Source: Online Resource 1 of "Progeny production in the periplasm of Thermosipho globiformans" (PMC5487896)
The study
The authors follow growth and changes of form in T. globiformans, an anaerobic, heat-loving, Gram-negative bacterium. Its rods are enclosed in a sheath-like toga, made of an outer membrane and an amorphous layer. They use high-temperature light microscopy of live cells, together with fluorescence and electron microscopy.

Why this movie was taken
It is part of the description of individual rods early in growth after stationary-phase cells are put into fresh medium. Strain MN14 was pre-cultivated for 1.5 h in a sealed anaerobic chamber, then filmed on a heated stage (coverslip about 65 °C) with a 60× objective, by transmitted light without phase contrast. There is no stain or fluorescent marker. Single panel; the arrow in the opening scene marks the rod to follow. The medium is prepared with elemental sulfur, and some can be carried into the chamber; the paper does not identify the other objects in this field. The scene was observed 10 min after filming began; frame interval and playback speed are not given. Scale bar (black line) 10 µm.

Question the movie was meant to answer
Does the marked rod change in shape or outline during early growth, and if so, how and how quickly?

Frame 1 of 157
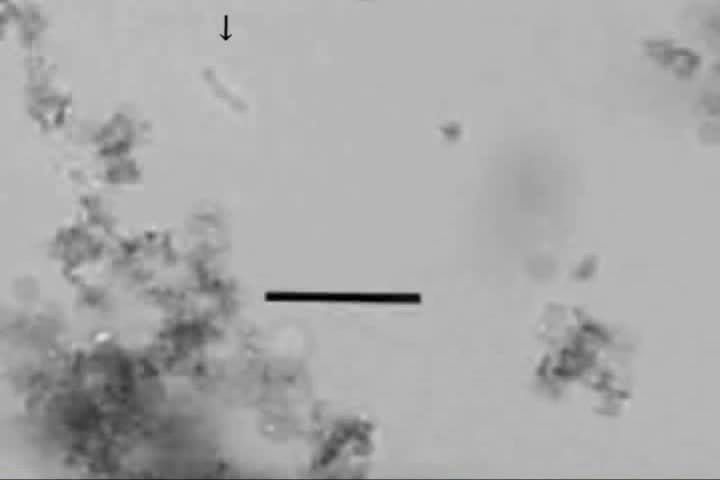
The marked rod is a single *Thermosipho globiformans* cell, a heat-loving anaerobe that ferments organic nutrients. In this order a cytoplasmic cylinder, bounded by inner membrane and a thin peptidoglycan wall, sits inside the toga, an outer sheath that typically balloons away from the cell at the poles (PMC3387000). The wall holds the rod shape against turgor, so the cylinder can lengthen only as fast as new peptidoglycan is inserted, while the toga must expand by its own supply of lipid and protein. If the two fall out of step, or the wall is locally weakened, the outline should change, and the movie tests whether it does and how quickly.

After 1.5 h in fresh medium at 65 °C, the cell has probably left stationary phase and resumed synthesis, though one frame cannot show growth. It is still a rod, about 4 µm long and gently curved. The pole farther from the scale bar is a small, dark knob with a slight narrowing behind it; this could be denser cytoplasm or a close-fitting polar toga. The cell's faintness reflects thin, unstained cytoplasm in bright field, so a close-fitting or empty toga could go unseen. It lies free of the granular clumps, which may be carried-over sulfur, cells or both; the frame cannot say which.

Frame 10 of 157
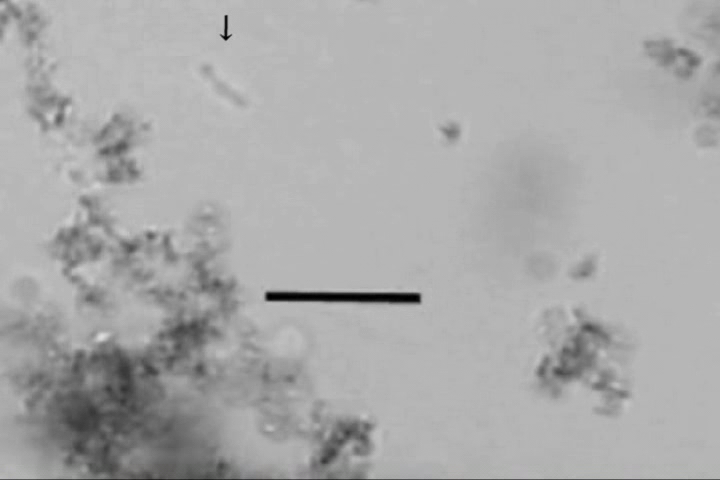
The marked cell keeps its rod form through this interval, so its wall is still holding the cylinder against turgor, with no visible sign of local failure. The rod remains slightly curved, about 4 µm long and of much the same width. Any difference in length is within the uncertainty of its faint ends, so elongation can be neither claimed nor excluded. The dark, knobbed pole farther from the scale bar was already present at the start and does not swell, so it is not evidence of a toga balloon forming.

The cell shifts by only a fraction of a micrometre while the neighbouring clumps stay in place. That is probably Brownian jostling of a cell loosely held near the glass, with no directed swimming. Wall and toga synthesis may be under way, but over these few frames neither produces a visible change in outline.

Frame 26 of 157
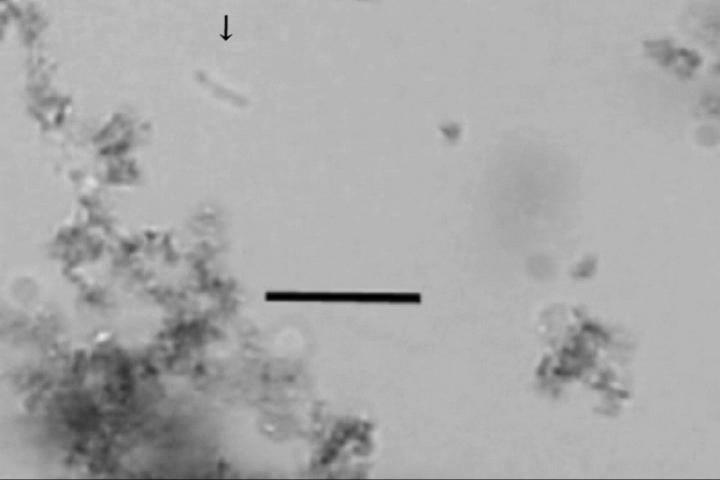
The marked cell keeps its rod form while turning as a unit, so the wall still holds the cylinder stiff and shows no sign of local yielding. Its orientation wavers slightly, then by the current frame it has swung roughly 10° from where it began. The darker, knobbed pole travels about half a micrometre, while the end nearer the scale bar barely shifts.

That uneven movement suggests the nearer end is loosely held, perhaps by the toga sticking to the glass, with thermal motion moving the free end. This is a guess: free rotational diffusion could look the same over so few frames, and a slow flow in the chamber is possible, though the nearby clumps do not move with the cell.

Length stays near 4 µm, within measurement error, neither pole balloons, and the middle does not constrict. The movement is therefore a change in position, not in form, and any growth remains too small to resolve.

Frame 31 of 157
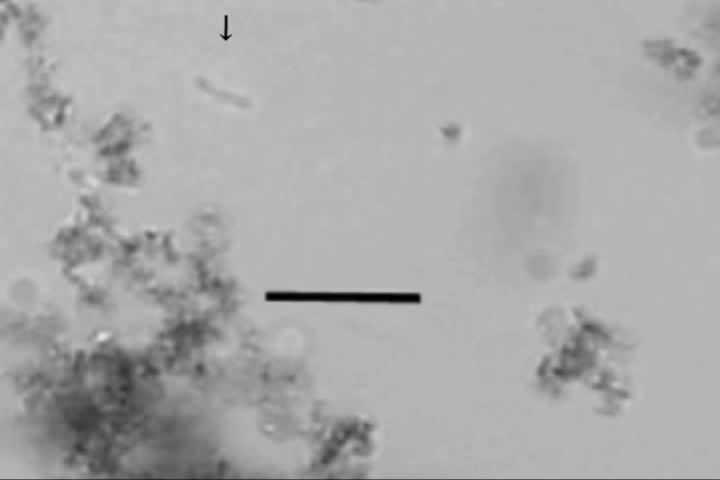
The marked cell is still a rigid rod being turned by its surroundings, and its wall shows no sign of yielding. The cell rotates by roughly 7°, mostly within the first two frames, then wavers around the new angle. This unsteady motion without sustained travel fits thermal jostling better than swimming or steady growth.

Both ends now move: the knobbed one by about 0.5 µm, while the end nearer the scale bar drifts outward by about 0.4 µm before easing partly back. This weakens my earlier guess that the nearer end is held to the glass. The cell is more likely free, or only loosely attached, beside clumps that stay put.

Its length remains about 4 µm, and its gentle curve varies no more than its blurred outline does. Neither pole balloons and no constriction appears. Wall insertion or toga expansion may be under way, but neither has produced a resolvable change in form.

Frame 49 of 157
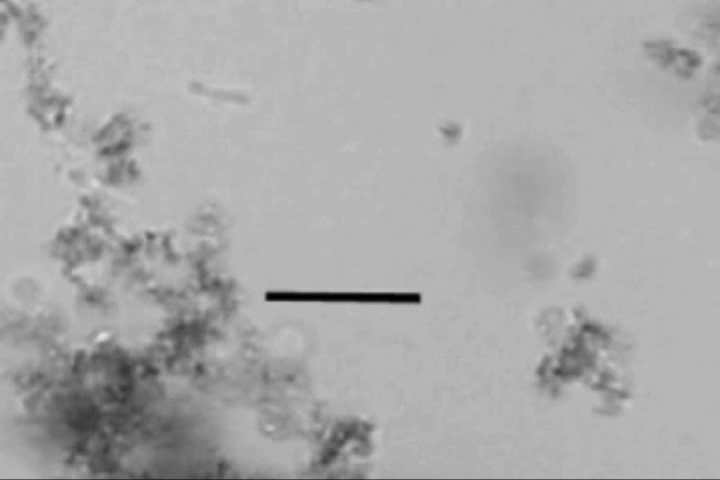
The marked cell is still turning as a stiff rod, so its wall continues to hold the cylinder's shape. It rotates by about 12°, in small steps in mainly one direction, while the clumps stay put. The two poles each move roughly 0.4 µm, with little travel of the whole cell.

This is probably hindered thermal motion. A free rod this size in water at 65 °C should turn by tens of degrees within a second, so unless the frames are very closely spaced, drag near the glass or loose toga contact is slowing it. My last note leaned too far toward a free cell.

The knob at the darker pole keeps the same width, about 0.65 µm, as at the start, with the same narrower neck behind it, so no polar toga balloon is growing. Length is still about 4 µm, so no elongation is resolvable either.

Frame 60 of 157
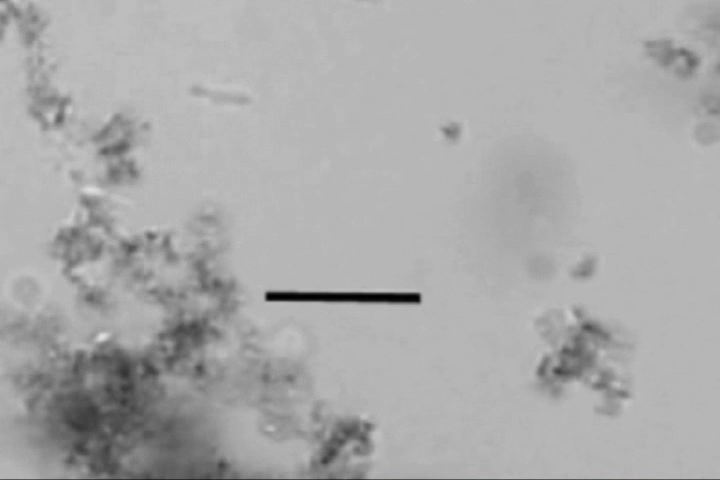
The marked cell stays a stiff rod, and its movement has nearly stalled: it turns by only about 3°, with the darker pole shifting roughly 0.3 µm and the other pole hardly at all. That supports hindered motion, probably from drag or loose contact at the glass, over free diffusion or swimming.

The knobbed darker pole, with the faint narrowing behind it, persists through the interval without enlarging. An expanding toga balloon should grow, so a small fixed swelling or denser polar cytoplasm is more likely.

The cell still measures about 4 µm, as it has since the start, so any lengthening of the cylinder is below what these frames can resolve. No constriction suggests division.

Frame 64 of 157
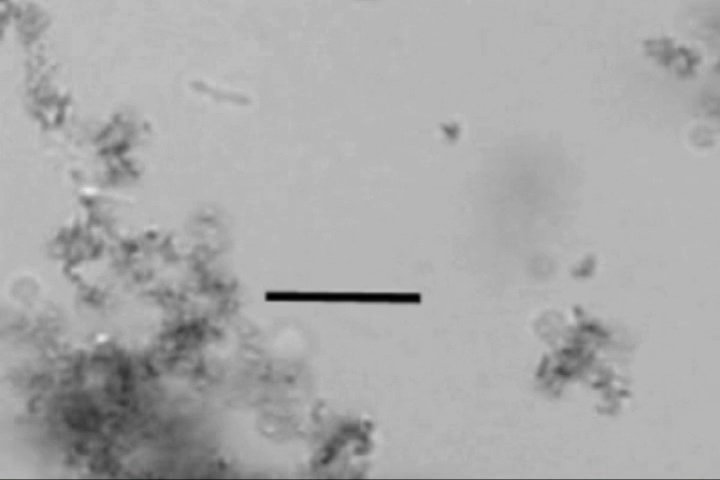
The marked cell moves again as a stiff rod, but now swings back the opposite way, so its wall still carries turgor without local yielding. It rotates by about 7°, reversing the slow turn of the earlier intervals, with the darker pole shifting roughly 0.35 µm and the other only about 0.1 µm. The stall in my last note was therefore just a pause, and a reversal is what thermal motion restrained by drag or loose contact near one end would give; a steady flow or growth would not turn a cell back. All of the swing falls in one frame step, but the next frames repeat the same image, so its speed cannot be judged.

The cell looks slightly slimmer and sharper, but a nearby round body also changes from disc to ring, which suggests a slight focus shift. The thinning is therefore not evidence that the cylinder has narrowed or the toga has tightened. The small knob remains without enlarging, and length stays near 4 µm. Neither toga ballooning, constriction nor resolvable elongation occurs in this short interval.

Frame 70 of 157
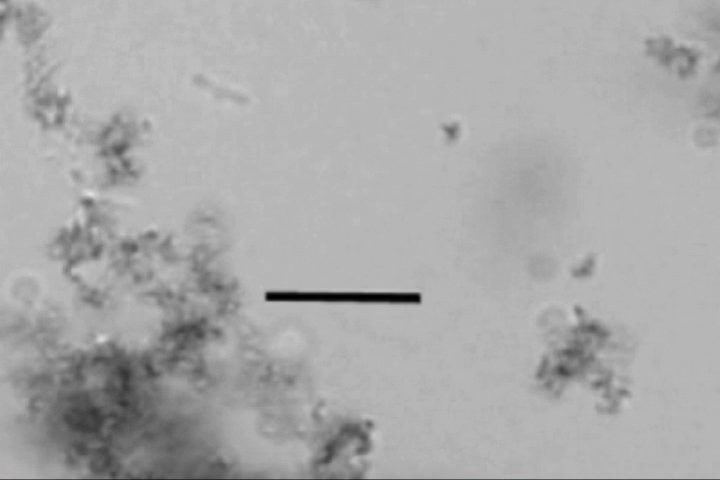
The marked cell probably begins to give way near its middle: a low shoulder rises on the side toward the scale bar, where the wall may be yielding to turgor. Local width there goes from about 0.6–0.7 to nearly 0.9 µm, and the middle of the rod pales while the knob and the other end stay dark, as if cytoplasm were spreading sideways. The change is close to the limit of resolution, but it sits at one place and grows over several frames, unlike focus flicker. It is one-sided, so it is not a division constriction.

The rod otherwise still turns as a unit, by about 6°, with the darker pole moving roughly 0.5 µm and the pole nearer the scale bar staying almost in place. Pivoting near that same end has now recurred over several intervals, which strengthens the case for loose toga or surface contact there, with thermal motion jostling the freer pole; the contact itself is not visible.

The knob at the darker pole does not enlarge, and overall length is still about 4 µm.

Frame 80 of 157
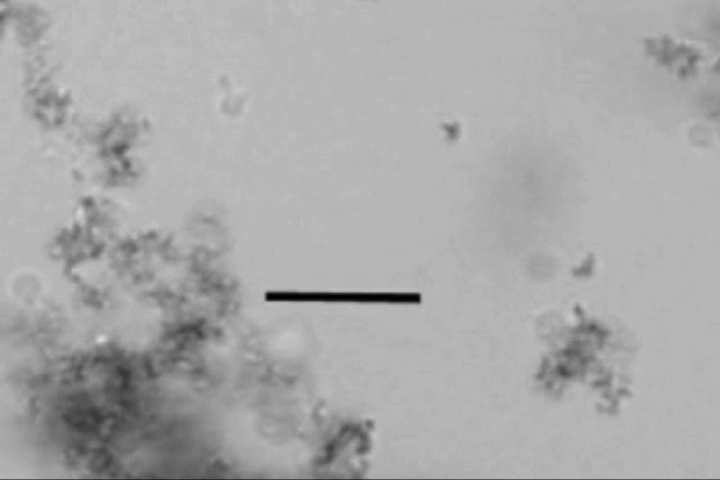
The marked cell loses its rod form, so the peptidoglycan wall has probably failed on one side and turgor is driving the cytoplasm out sideways. The mid-cell shoulder widens past 1 µm, stands out as a bump, then becomes a lobe toward the scale bar with a dark outer edge and a paler interior, while both poles are still visible. As the lobe rounds up, the two halves of the rod fold toward each other like a hinge: the distance between the poles drops from nearly 3 µm to under 2 µm. In the last step the darker pole swings about 0.7 µm sideways; it is not swallowed, and it now tips an arm projecting from the body on the side away from the bar. The other half is reduced to a short corner on a body roughly 1.3 µm across.

The species is described as turning into spheroids with a defect in peptidoglycan formation (PMC6395878), which favours local wall failure. In a companion movie of another culture, a small balloon grows at the angle between two long rod halves, much as here, and the authors describe it as cells moving into a balloon. So the lobe may be toga filling with the bent cylinder as well as escaping cytoplasm; bright field cannot separate them. Simple tilting would shorten the rod but not create a side lobe.

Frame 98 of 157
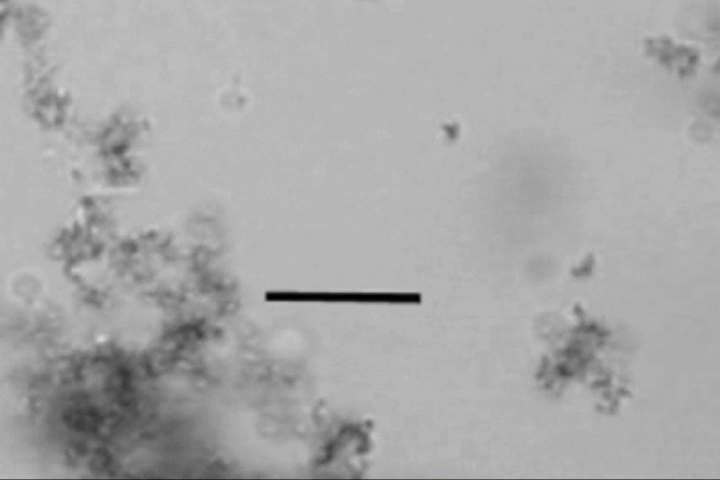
The marked cell rounds up into a small body that still carries both remnants of the rod, so wall probably persists at each end after the middle has given way. The arm bearing the former dark pole stays on the side away from the scale bar: its tip comes in from about 2 to 1.5 µm from the body's centre and pales, but it does not disappear. This retraction is much slower than the collapse just before, perhaps because the remaining stretch of wall still resists, though tilting could also shorten the arm.

The body, about 1.3 µm across, first holds a dark U-shaped band around a pale notch that opens toward the arm. That could be the cylinder bent inside the toga or cytoplasm lining one side. The end of the band nearest the old second pole then darkens into a compact spot at the body's margin, probably the short remnant of that half seen nearly end-on or folded back. The bright rim outside the body is probably mostly optical, since the rod had a similar fringe.

An intact outline argues against complete bursting, but not against leakage or death. Similar pale round bodies nearby may be cells that rounded earlier; that is a guess.

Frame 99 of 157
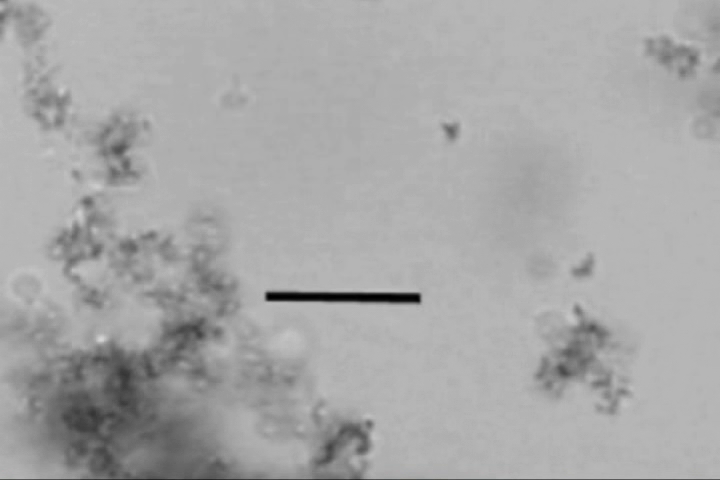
The rounded cell does not clearly change over this single frame step: the body stays in place, so the collapse of the rod has largely run its course and its contents have not visibly burst out. The dark spot at its margin and its rim both fade, but the whole field darkens slightly and fine detail elsewhere softens at the same moment, so image quality probably explains much of this. Leakage of cytoplasm would also lower contrast, yet one frame cannot show it.

The faint arm still extends from the side away from the scale bar, unchanged in length at about 1.5 µm from the body's centre. It is probably a remnant of cylinder still held by wall, or an emptied fold of toga, so rounding is incomplete.

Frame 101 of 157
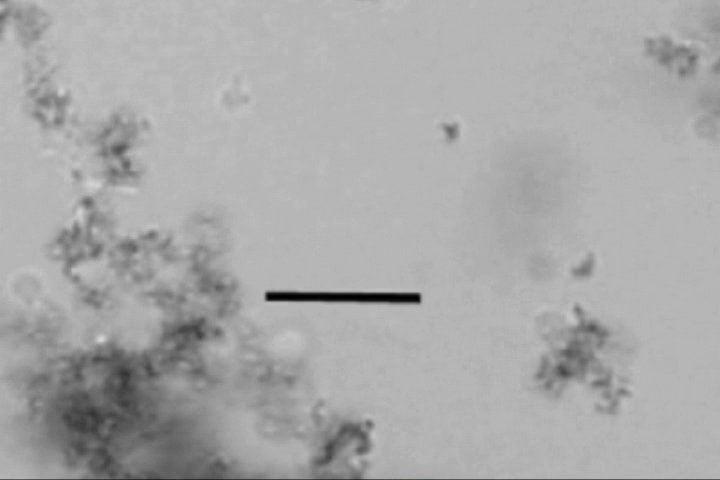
The marked cell is still only part-way from rod to sphere, and two remnants of the cylinder stand out from the rounded body. One arm, tipped by the former dark pole, still points away from the scale bar; a shorter, dark-tipped one points sideways, roughly parallel to the bar, where the other half of the rod had been. Some wall probably still holds both while the stretch between them has given way, with the two arms set at an angle around the swelling.

The first of the two frames repeats the previous image, so only the last step carries information. In it fine detail sharpens across the field, and the short side arm, previously seen as a spot at the margin, is resolved as a projection about 0.9 µm from the body's centre. It may have been there but blurred, or may have turned into profile. The longer arm's tip hardly moves, so retraction is not shown.

The contrast lost in the previous frame returns, which points to image quality, not leakage, as its cause. The cell shows no visible rupture, though its viability remains unknown.

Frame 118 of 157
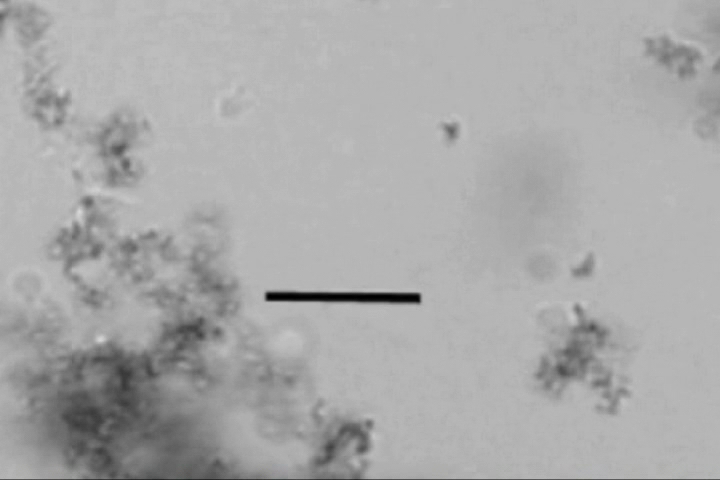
The marked cell has passed its abrupt collapse and is now changing slowly, as expected if most of the turgor that drove the cytoplasm sideways has been spent. Its two arms behave differently. The shorter one, pointing sideways along the bar, is clear through the first half of the interval, about 1 µm from the body's centre at its tip; it then fades and merges into the body, which becomes an oblique oval drawn out toward it. That stretch of cylinder is probably being taken in or folded inside the toga, though tilting out of view would look similar.

The longer arm persists at a steady 1.5 µm from the centre to its dark tip and leans about 15–20° toward the shorter one. A length that stays constant while the angle changes suggests a stiff remnant, probably still walled.

The body drifts about half a micrometre toward the scale bar but stays a little over 1 µm across, neither swelling steadily nor bursting. The rod does not re-form, so any wall repair has not restored its shape. A persistent outline argues against wholesale lysis but does not show whether the cell is alive.

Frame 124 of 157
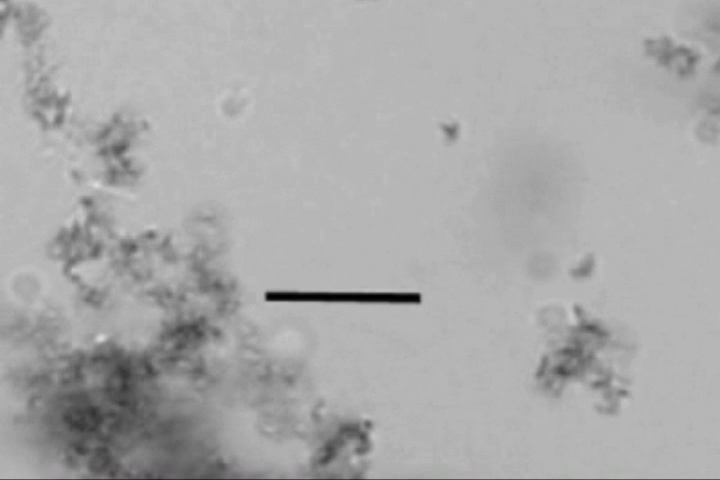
The marked cell rounds further as the remains of its shorter arm fold into the body, leaving only a blunt corner on that side. With less walled cylinder there to hold an angle, membrane tension and any residual turgor can even out the surface. The longer arm does not retract: it straightens back by about 20° to point away from the scale bar, its dark tip still about 1.5 µm from the body's centre, and only pales in the current frame. Rounding is therefore incomplete, and a piece of cylinder or a toga fold remains outside the body.

The body's interior darkens by roughly half, in a band curving around a pale notch at the base of the arm. Cytoplasm gathering as the short arm is taken in could do this, but a slight focus change or the body turning may contribute. The dark body is about 1.2 µm across and does not enlarge clearly or burst, which points to contents retained inside an intact envelope. Survival remains untested.

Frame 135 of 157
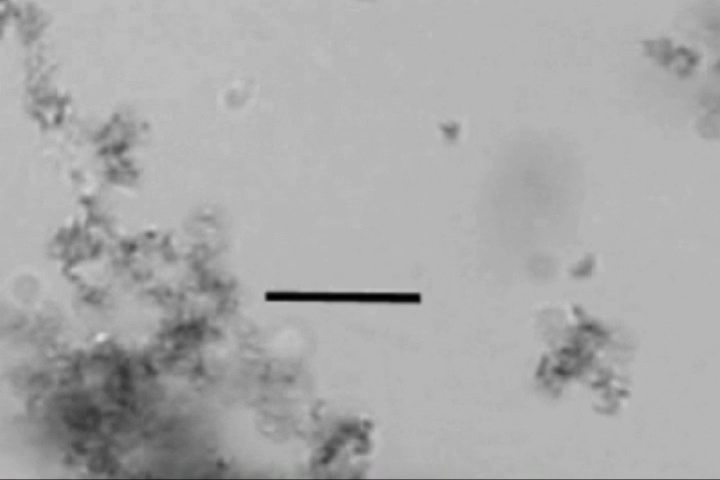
The marked cell stays collapsed and compact, and moves as a unit: the body shifts about 0.6 µm away from the scale bar during the first half of the interval, then nearly stops, while the clumps stay put. Meanwhile its remaining arm turns by about 25°, toward the side where the shorter arm used to be. The arm becomes hard to see during the shift, then returns with a dark tip at nearly the same distance from the body's centre, about 1.6–1.8 µm. The body has probably rolled or been jostled thermally on a loose attachment, carrying a stiff remnant with it, so the temporary loss is better read as tilt or focus than as retraction and regrowth.

The dark body remains about 1.2 µm across, with its darkest part on one side and a pale patch at the base of the arm. Cytoplasm unevenly packed inside the toga could give this, though such contrast varies with orientation. No rod re-forms and no bursting is visible, but survival remains unknown.

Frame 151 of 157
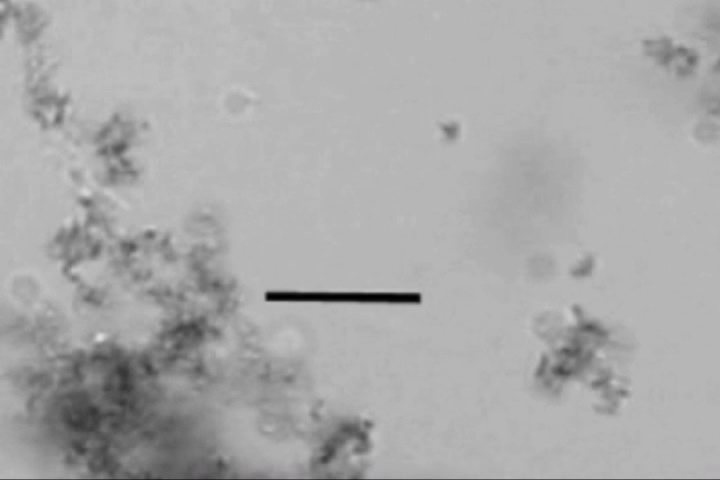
The rounded cell keeps its collapsed form while its single arm swings steadily round, from pointing obliquely away from the scale bar to lying parallel with it. The turn can be followed through the interval, about 50° in all, mostly in its middle, and the arm's reach stays near 1.9–2 µm from the body's centre. It is therefore the same remnant coming into clear profile, not a new thread of envelope. The body has probably rolled on a loose attachment, though the arm could also pivot at its base. Along the way its tip appears as a dark bead before the arm sharpens into a thin stalk about 1 µm long, slightly fainter at the current frame.

The dark body is about 1.3–1.5 µm across, so continued swelling is not shown beyond a possible tenth or so. Its outline becomes nearly circular and its interior more evenly grey, which could mean contents spreading under the envelope or the body turning its rounder face to view. A shift of about 0.3 µm back toward the bar near the end fits thermal jostling. No rod re-forms and nothing visibly bursts; survival remains untested.

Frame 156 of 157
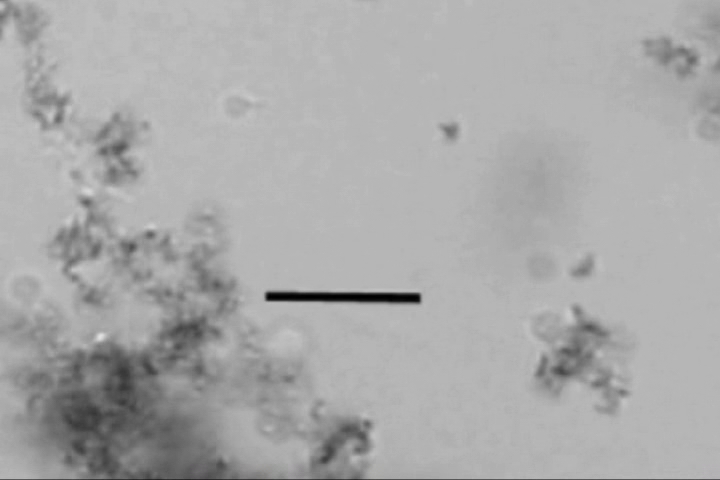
The rounded cell holds its collapsed form to nearly the end of the movie, keeping a thin projection that its body now seems to taper into, like a teardrop. The projection stays at about 1 µm long and points the same way throughout, roughly parallel to the scale bar. Its slight fading in my last note was therefore probably contrast, not retraction. A persistent stalk fits a stretch of cylinder still held by wall, or a toga fold pulled out where the cell touches the glass; neither can be identified without a stain.

The dark body, about 1.3–1.5 µm across, drifts only about 0.2 µm, within what thermal jostling would give, and neither swells nor bursts.

Over the movie, then, the rod kept its form, gave way at mid-cell and folded into a rounded body mostly within about ten frames, and then slowly took in one half while the remnant of the other stayed outside. The rod did not recover. Local wall failure remains my best guess for the cause, and whether the cell survives is unknown.

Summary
*Thermosipho globiformans* keeps its rod shape because a thin peptidoglycan wall holds the cytoplasmic cylinder against turgor, inside a looser toga. No clock or frame interval is given, so times are frame numbers, within a scene observed 10 min after filming began.

From frame 1 to about 65, the marked cell stayed a slightly curved rod about 4 µm long, with a small dark knob at one pole. It turned in small steps, back and forth, probably by restrained thermal motion, without resolvable growth or constriction. A low shoulder appeared at mid-cell at about frames 66–70. By frame 80 it had become a rounded lobe, and the two halves of the rod had folded toward each other around it. Local wall failure, with turgor pushing the cytoplasm out, is my best guess; bending of the cylinder into a toga balloon could contribute.

From frames 80 to 124 both halves remained as short arms. The one nearer the scale bar was gradually taken into the body or turned out of view. The other, carrying the knobbed pole, shortened early, then kept its length and swung round, still projecting at 156. No rod re-formed and no wholesale bursting was visible. Survival is unknown.

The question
Yes: the marked rod changes from a plain rod to a compact, rounded body with a short arm. The movie answers "whether" clearly and "how" and "how quickly" partly. Frames 1 and 49 show the rod, frame 74 the side bump, frame 80 the rounded lobe with the folded halves, frame 110 a body with two arms, and frame 156 a rounded body with one.

The change starts as a lateral mid-cell bulge and is mostly complete within about ten frames, after some 65 with no resolvable change in form; remodelling then continues slowly. Some frames are repeats and neither frame interval nor playback speed is known, so this cannot be given in seconds. Bright field cannot separate wall, inner membrane and toga, so the mechanism remains inferred. One cell cannot show how common this is, but the species is described as transforming into spheroids with a defect in peptidoglycan formation (PMC6395878), and a companion movie shows a balloon growing at the angle between two rod halves.

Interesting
1. The bulge arose near mid-cell, not at the knobbed pole. Mid-cell may be where wall is being inserted or cut, and therefore weakest. The site is fairly certain, the cause a guess. Fluorescent D-amino acids, if they work anaerobically at 65 °C, or electron tomography of early bulges could test it.

2. The rounded body need not hold much more than the rod did. Judged by the same dark edge, the rod was about 0.6 by 4 µm and the body 1.2–1.5 µm across, which gives anything from no gain to about a twofold gain in volume, and a similar surface area. The conversion might therefore need little new envelope. My confidence is low, because blur affects both sizes. Membrane and DNA dyes would show which compartment enlarged, and changing medium osmolarity would test turgor's role.

3. The two halves of the rod had different fates: one was lost into the body or from view, while the other remained as an arm of nearly constant length for about 60 frames as it swung round. That the late projection is the old knobbed half is fairly certain; whether it is walled cylinder or an emptied toga fold is not. Wall and membrane staining, or correlative electron microscopy, could identify it; longer filming with viability dyes would show whether such cells survive, regrow or die.

